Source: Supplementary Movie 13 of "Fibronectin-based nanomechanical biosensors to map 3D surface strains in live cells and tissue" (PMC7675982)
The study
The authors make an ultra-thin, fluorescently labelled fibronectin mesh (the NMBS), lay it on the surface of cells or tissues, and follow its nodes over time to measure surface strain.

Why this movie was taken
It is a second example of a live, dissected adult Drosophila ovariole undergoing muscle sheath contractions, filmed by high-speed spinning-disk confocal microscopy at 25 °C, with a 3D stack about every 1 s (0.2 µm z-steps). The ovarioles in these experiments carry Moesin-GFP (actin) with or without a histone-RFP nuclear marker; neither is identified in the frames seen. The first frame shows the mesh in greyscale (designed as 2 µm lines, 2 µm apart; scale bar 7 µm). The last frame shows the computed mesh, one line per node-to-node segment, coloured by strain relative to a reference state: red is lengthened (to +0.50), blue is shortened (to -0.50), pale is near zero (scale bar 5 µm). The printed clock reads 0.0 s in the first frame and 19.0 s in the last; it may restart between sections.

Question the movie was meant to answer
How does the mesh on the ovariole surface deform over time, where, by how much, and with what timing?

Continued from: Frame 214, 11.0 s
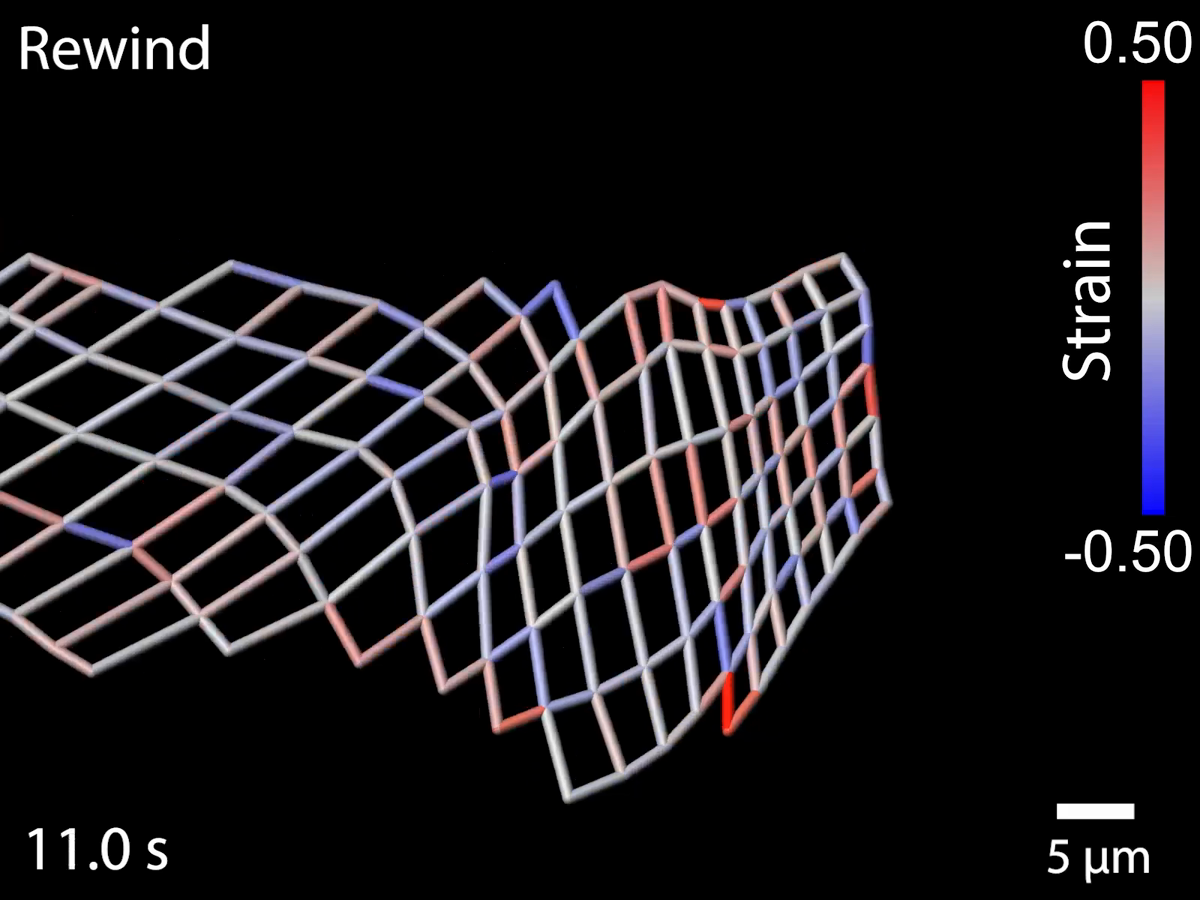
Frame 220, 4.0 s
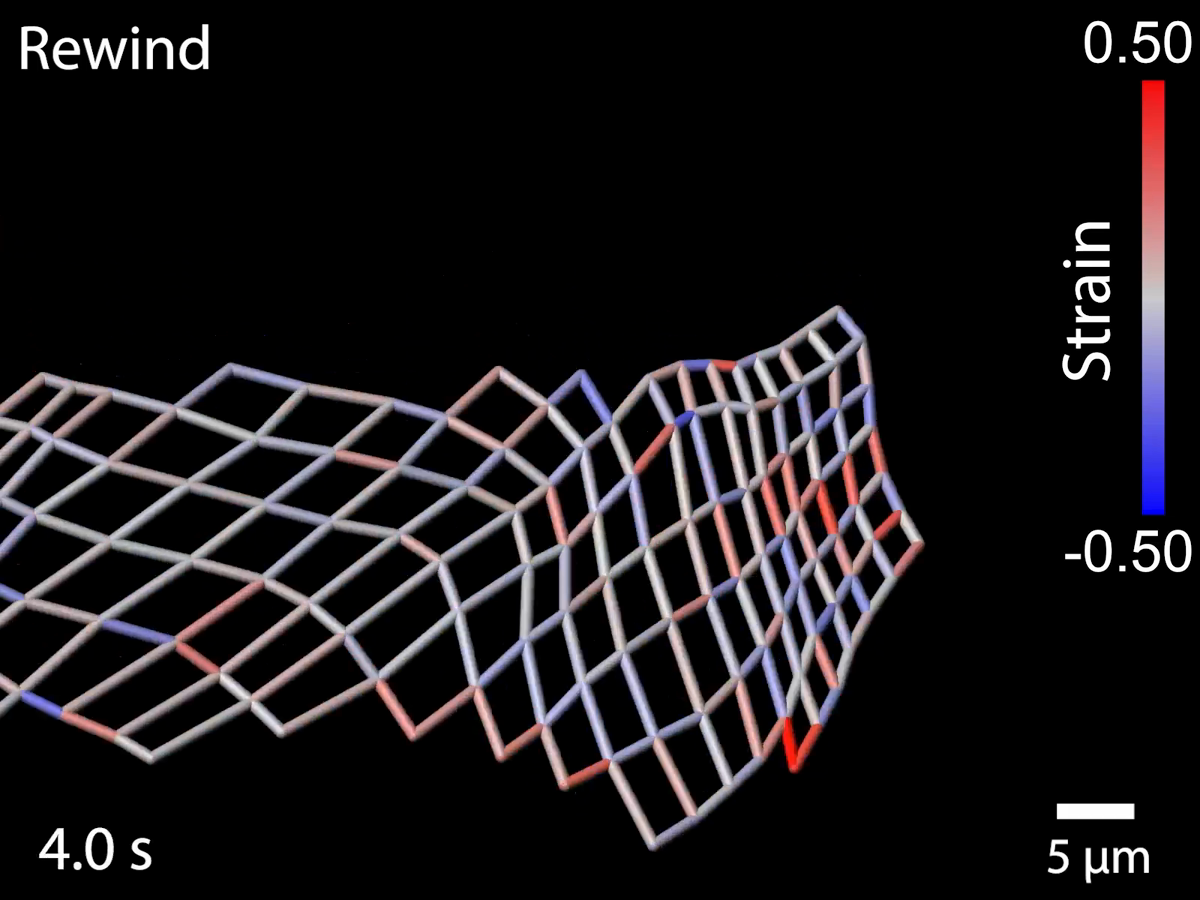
The recording is still running backward, so no new beat occurs. Read forward from 4.0 to 11.0 s, strong stretch lingers on the far flank at 4.0 s, the ovariole surface is quiet over most of the bulge at 5.0 s, shortens near its upper margin at 6.0 s, and by 7.0 s is broadly stretched. It eases by 8.0 s and shortens in the lower half at 10.0 s. The 7.0 s stretch also reaches the junction and adjoining lower edge of the narrow stretch, so "passive carriage" was too simple: that edge probably transmits pull from beating tissue nearby. The stretch on the far flank at 4.0 s suggests slower recovery there or node error on that slope.

The ovariole itself does not creep sideways, although the mesh slides and tilts across the view: this is the camera turning during the rewind. At matching times in the still view of the first playback, the quiet states at 4.0, 5.0, 8.0 and 9.0 s return to within about 1 µm of one another. The surface therefore comes back to nearly the same place between early beats, as a reversible contraction should. In the narrow stretch, one shortened segment beside a stretched one persists throughout, more like a misplaced reference node than muscle activity.

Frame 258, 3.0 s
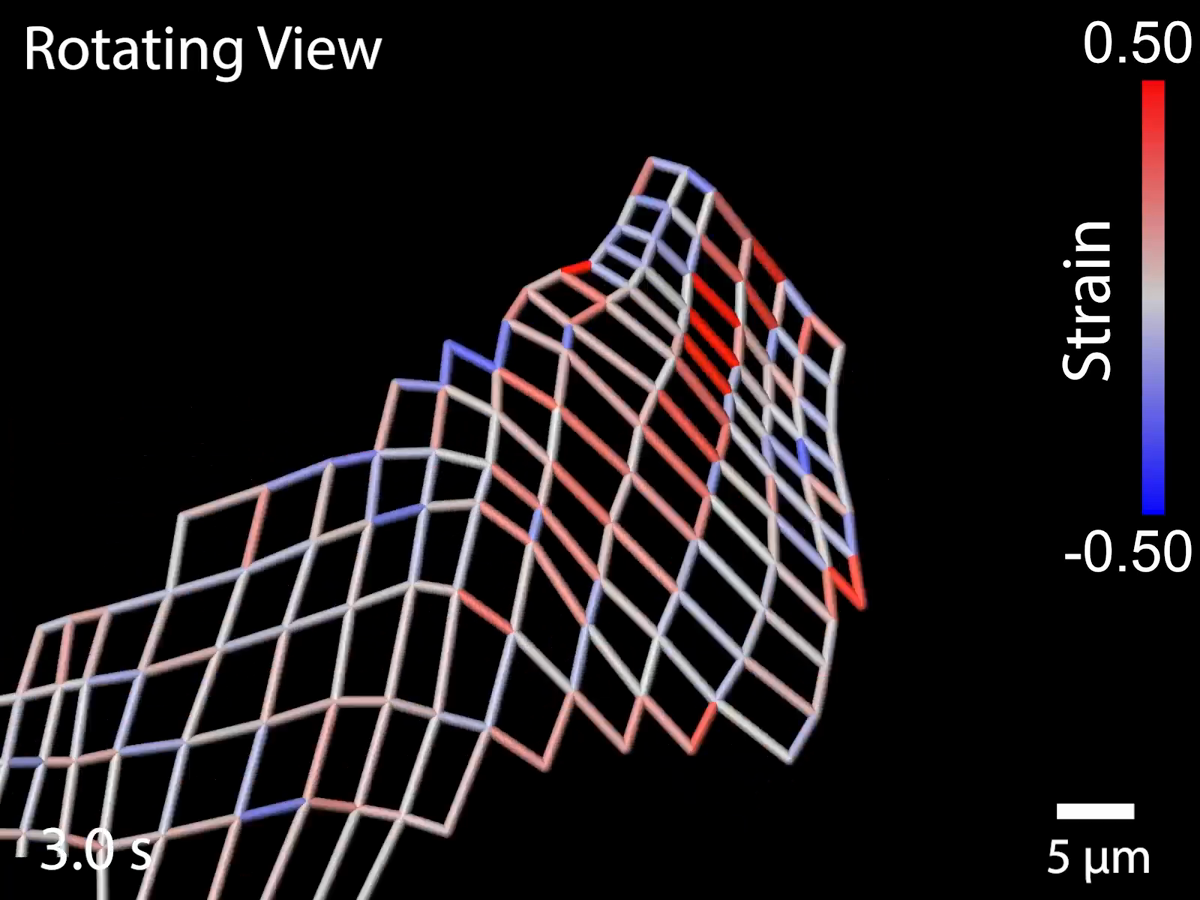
The ovariole does not make a new beat here. The rewind ends, and the recording replays its first cycle from a turning viewpoint, so this adds no independent support for the 4 s rhythm. The upper-margin shortening at 2.0 s again gives way to broad crosswise stretch by 3.0 s, and the stretch is clearly directional: strands running across the bulge lengthen, while those in the other direction mostly stay near zero or shorten slightly. That suits one side of the bulge still being displaced after the other has returned, as the first playback showed, better than uniform swelling. Muscle contraction is the probable driver, though the direction of its fibres here is unknown.

The new angle places the strongest stretch, several neighbouring segments, along the crest where the bulge turns onto its far flank. Beyond it, strain falls abruptly and becomes mixed. This crest lies at the border between the displaced and returned tissue, and may also bend or yield most, but depth error matters on such a slope.

The narrow stretch remains mildly strained. At its upper margin, one node jumps inward at 2.0 s, greatly lengthening its segments, then is back in place by 3.0 s while its neighbours barely respond, so mistracking is likelier than contraction.

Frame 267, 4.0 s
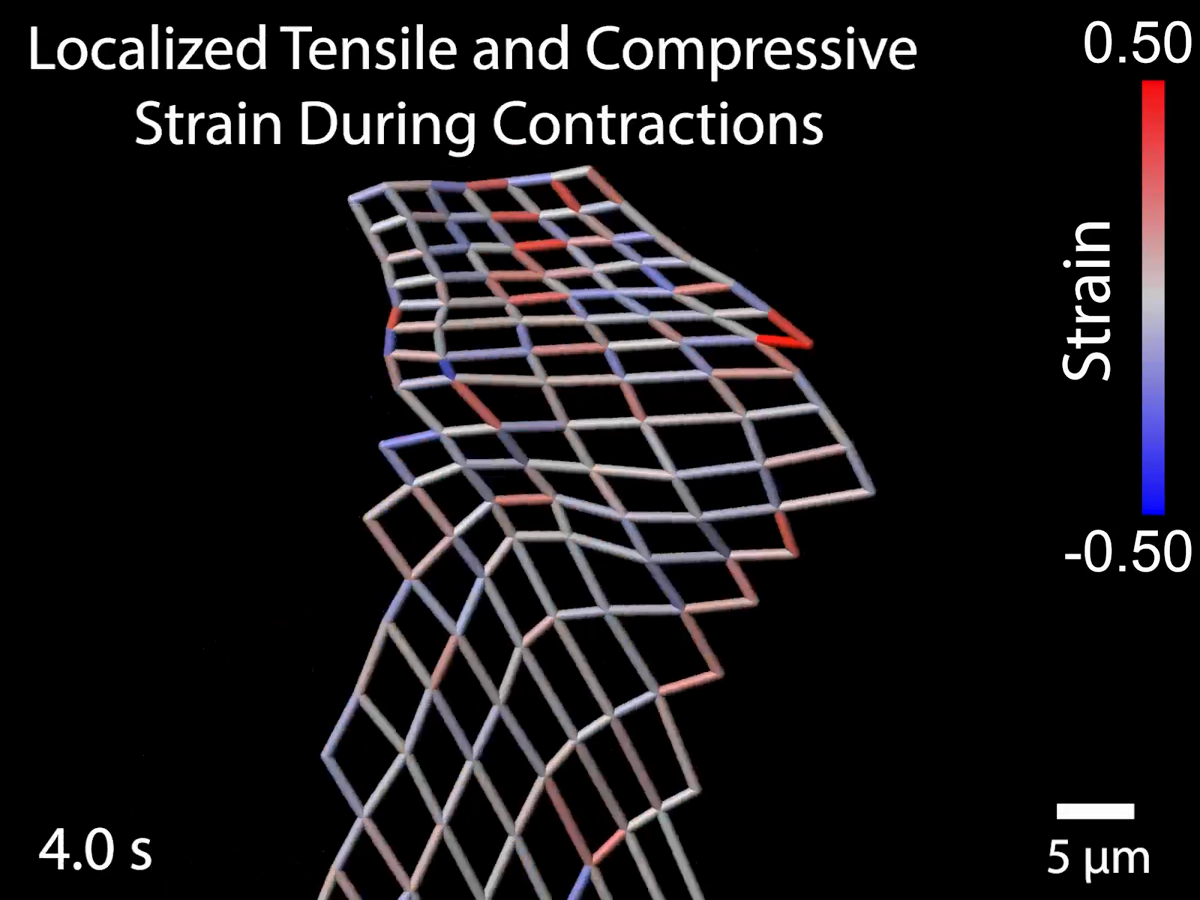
The ovariole surface lets go of the broad stretch that followed its first shortening. The 3.0 s state is held while the view turns, so all of the physiology lies in the step to 4.0 s. By then most crosswise segments on the bulge's near face are back close to zero, as expected if pull from nearby circular fibres, or pressure from displaced chamber contents, has eased. This is still a replay, not another beat.

Recovery is uneven. Along the crest onto the far flank, several segments from the strongest band at 3.0 s stay stretched, now among shortened neighbours. Because they share a row, delayed recovery looks somewhat likelier than the isolated node error I allowed for earlier, perhaps from slower fibre relaxation or tissue strained across a bend; depth error on the slope remains possible.

By contrast, one corner node at the flank's margin keeps its two segments strongly stretched at both times, which suggests poor edge tracking. The narrow stretch remains mostly mildly strained.

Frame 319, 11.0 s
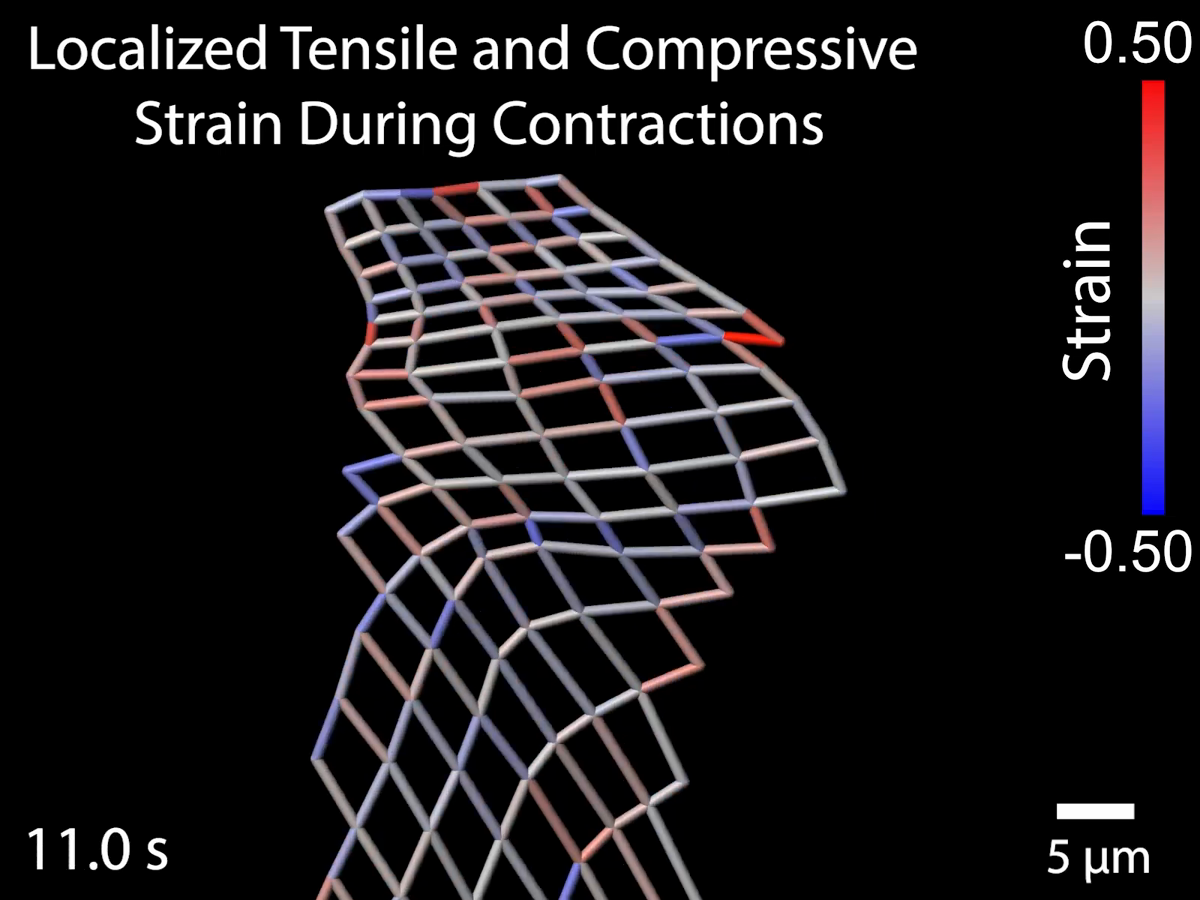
The ovariole surface runs through its second beat and into its third again, replayed from the new angle, so this is not added evidence for the rhythm. At 6.0 s the shortened band crosses many rows, from the far flank almost to the junction, yet in most rows only one crosswise segment shortens strongly. A circular fibre contracting along its length should shorten several segments in a row. The pattern better suits a local crease, a short active patch in many adjacent fibres, or a border between tissue that has shifted sideways and tissue that has not, either truly or because the stack scanned them at different moments.

By 7.0 s crosswise stretch spreads over the bulge and peaks again along the crest, then largely eases by 8.0 s. The crest had also cleared by 5.0 s, so its late recovery at 4.0 s was not a fixed slow relaxation. Its return in the same place suggests a preferred site of stretch or a repeated depth error.

At 9.0 s lengthening is patchy, through the middle of the bulge and at the junction. At 10.0 s a line of shortened segments again crosses many rows, now on the lower-margin half, with stretch beside it on the crest. By 11.0 s strain is milder because both sides are displaced together, rather than because the surface has returned. The flank's corner node stays stretched throughout, as poor tracking would predict.

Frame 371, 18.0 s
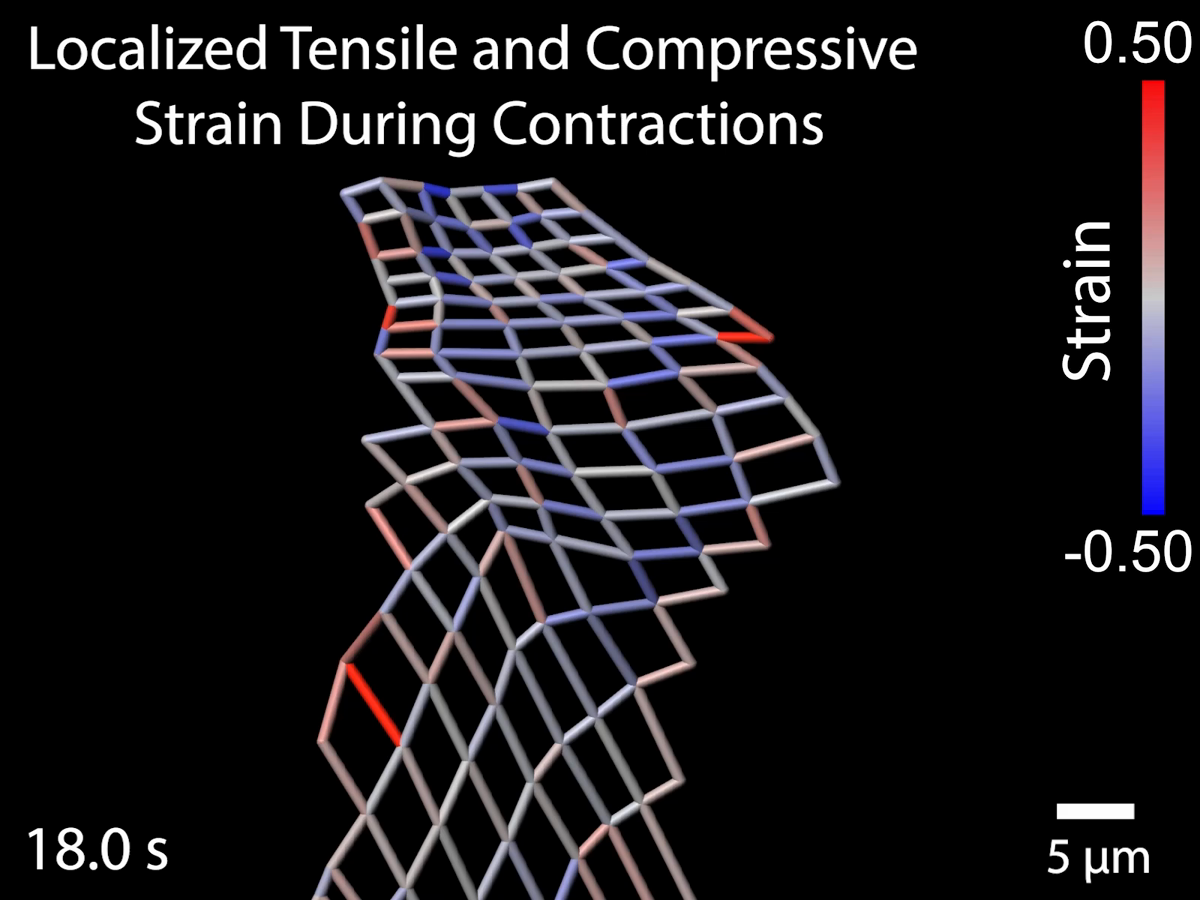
The ovariole surface replays its later beats, and this view recasts the strain bands as a rocking motion whose two sides move out of step. The bulge's margins each swing sideways by roughly 1.5 to 2 µm toward the upper-margin side and back. At 12.0 s both are displaced; by 13.0 s the lower side is nearly back and the upper side is returning. At 14.0 s the lower side is displaced again while the upper side has come to rest, and a row-crossing line of shortened segments appears between them. By 15.0 s both are displaced and strain is mild. At 16.0 s the lower side returns first while the upper side stays out, stretching a parallel line nearer the middle. After a quieter 17.0 s, the lower side is displaced alone at 18.0 s, with broader shortening.

The lower side thus leads the upper by one stack both outward and back. Strain appears mainly when only one side has moved, so little strain need not mean relaxed muscle. A contraction wave crossing the sheath could produce this lag. So could scanning the two sides at different moments within one stack while the tissue swings, which would readily give a lag of just one stack. My idea of different circular fibres dominating successive beats is no longer needed. At 18.0 s, the sharply stretched segment at the narrow stretch's upper margin probably reflects a mistracked edge node.

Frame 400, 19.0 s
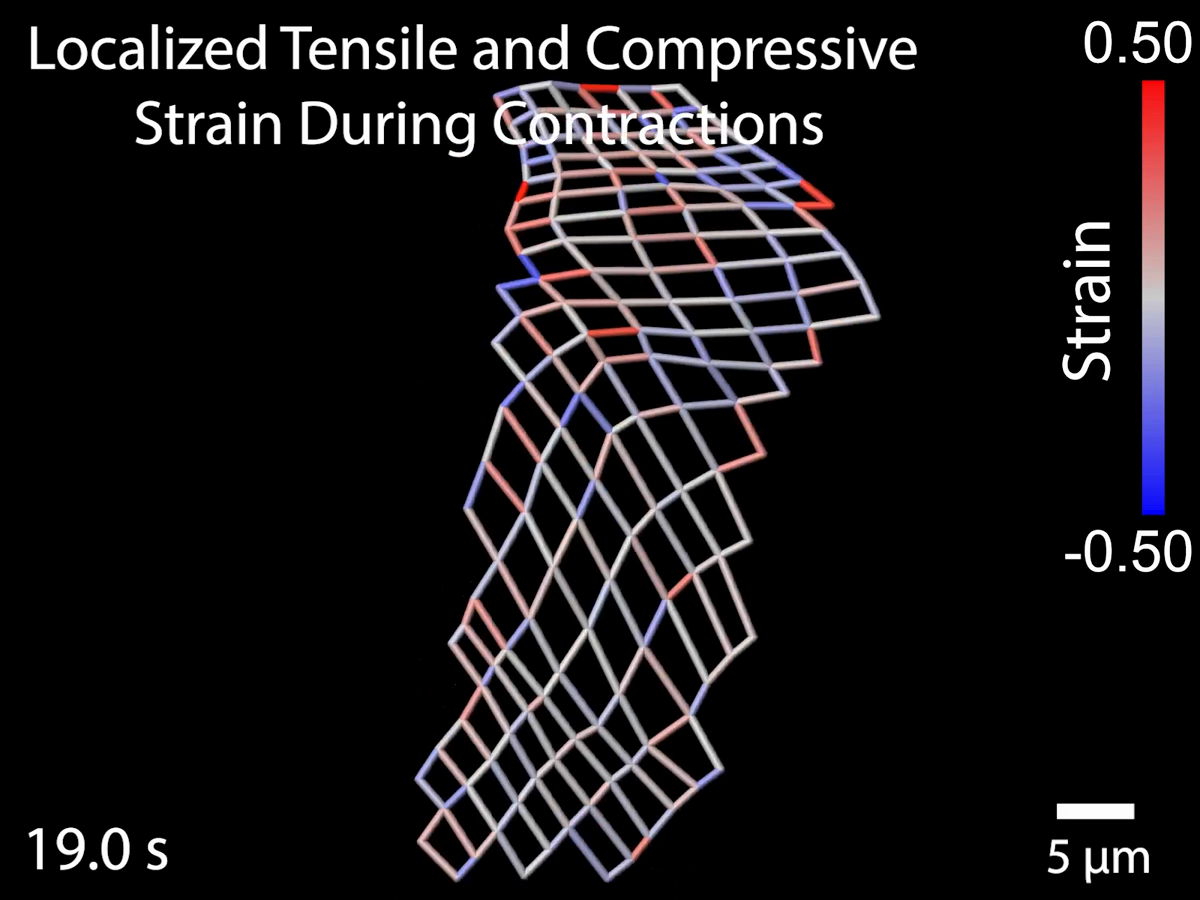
The bulge reverses its broad shortening within one second, as expected if sheath muscle released or the tissue swung back. By 19.0 s many crosswise segments on its upper-margin half and through its middle are lengthened, including one near the junction that stretches strongly. Segments toward the lower margin stay near zero or slightly shortened. This resembles the one-second reversals after 2.0 and 6.0 s, but with an opposing bias across the bulge, so the two sides probably remain out of step. A travelling contraction or motion during the scan could still explain that.

The narrow stretch's sharply lengthened edge segment drops to mild strain at the same step, while its neighbours change little, which supports mistracking. The flank's corner node stays stretched regardless, as a persistent tracking error would.

With the whole surface in view and 19.0 s held, the narrow stretch and its packed far patch show only mild, mixed strain. A strong contraction there is unlikely at this moment, but one time point cannot exclude muscle activity at others.

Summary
The Drosophila ovariole is a tube of egg chambers wrapped in a thin sheath of circular muscle, which in other work contracts rhythmically even when the ovariole is isolated (PMC1526757). Here only the fibronectin mesh is visible, so muscle action is inferred. At 0.0 s the mesh forms a narrow stretch, which may span beyond the tissue, and covers a bulge. It is already unevenly deformed; this state is probably the zero-strain reference. From 1.0 s the bulge deforms. Its lower side swings 1 to 2 µm toward its upper margin, and the upper side follows one stack later. Crosswise segments between them shorten when only the lower side has moved, at 2.0, 6.0, 10.0, 14.0 and, more broadly, 18.0 s. They stretch when the lower side has returned first, most clearly at 3.0, 7.0 and 16.0 s; stretch also returns at 19.0 s. When both sides are displaced, at 11.0-12.0 and 15.0 s, strain is mild. The shortened band lies near the upper margin in early beats and in the lower half at 10.0 and 14.0 s. The narrow stretch strains mildly and moves by about 1.5 µm beside the junction and less beyond. The surface comes back close to its starting place between beats, without lasting creep. Rotations and replays, including the turning rewind, add viewpoints, not new beats.

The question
The movie answers partly. Where: the bulge and its junction deform most, mainly in crosswise segments, while the narrow stretch changes little. How much: most segments stay well below the limits, and shortened bands reach roughly -0.2 to -0.4 (2.0 and 6.0 s). The strongest stretches near +0.50 include coherent rows on the crest at 3.0 s, but also untrustworthy edge nodes. When: shortening recurs about every 4 s, or 15 times a minute, close to the mean of 12.5 reported for ovarioles inside the ovary and above the 2.9 for isolated ones (PMC1526757). One stack per second could alias faster beats, and motion during a scan could create or shift bands. Repeated surface movement is therefore shown, but its true frequency, how much of the banded strain is real and the muscle causing it are not.

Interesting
The bulge's lower side leads its upper side by one stack in every beat whose onset and return can be followed, with strain bands at the border between them. This could be a contraction wave crossing the sheath or a scanning artefact, and a lag of just one stack keeps the artefact a strong possibility. I am fairly sure of the lag, not of its cause. Reversing the scan direction, or imaging faster alongside a muscle calcium reporter, would separate them.

The crest onto the bulge's far flank stretches strongly at 3.0 and 7.0 s, and some of it stays stretched at 4.0 s. It may be a compliant hinge that protects neighbouring tissue, the usual border between early and late movement, or a site of repeated depth error. Confidence is low to moderate. Imaging from another side, with basement membrane labelled before and after collagenase, would test this.

The narrow stretch moves yet barely strains. It may be less active, stiffer, sheared with little segment lengthening, or simply mesh without tissue beneath. I am fairly sure of the low segment strain, not of its cause. Labelling nuclei and sheath muscle would show what lies beneath; measuring angles between strands and locally blocking contraction in the bulge would show whether its motion is passive.

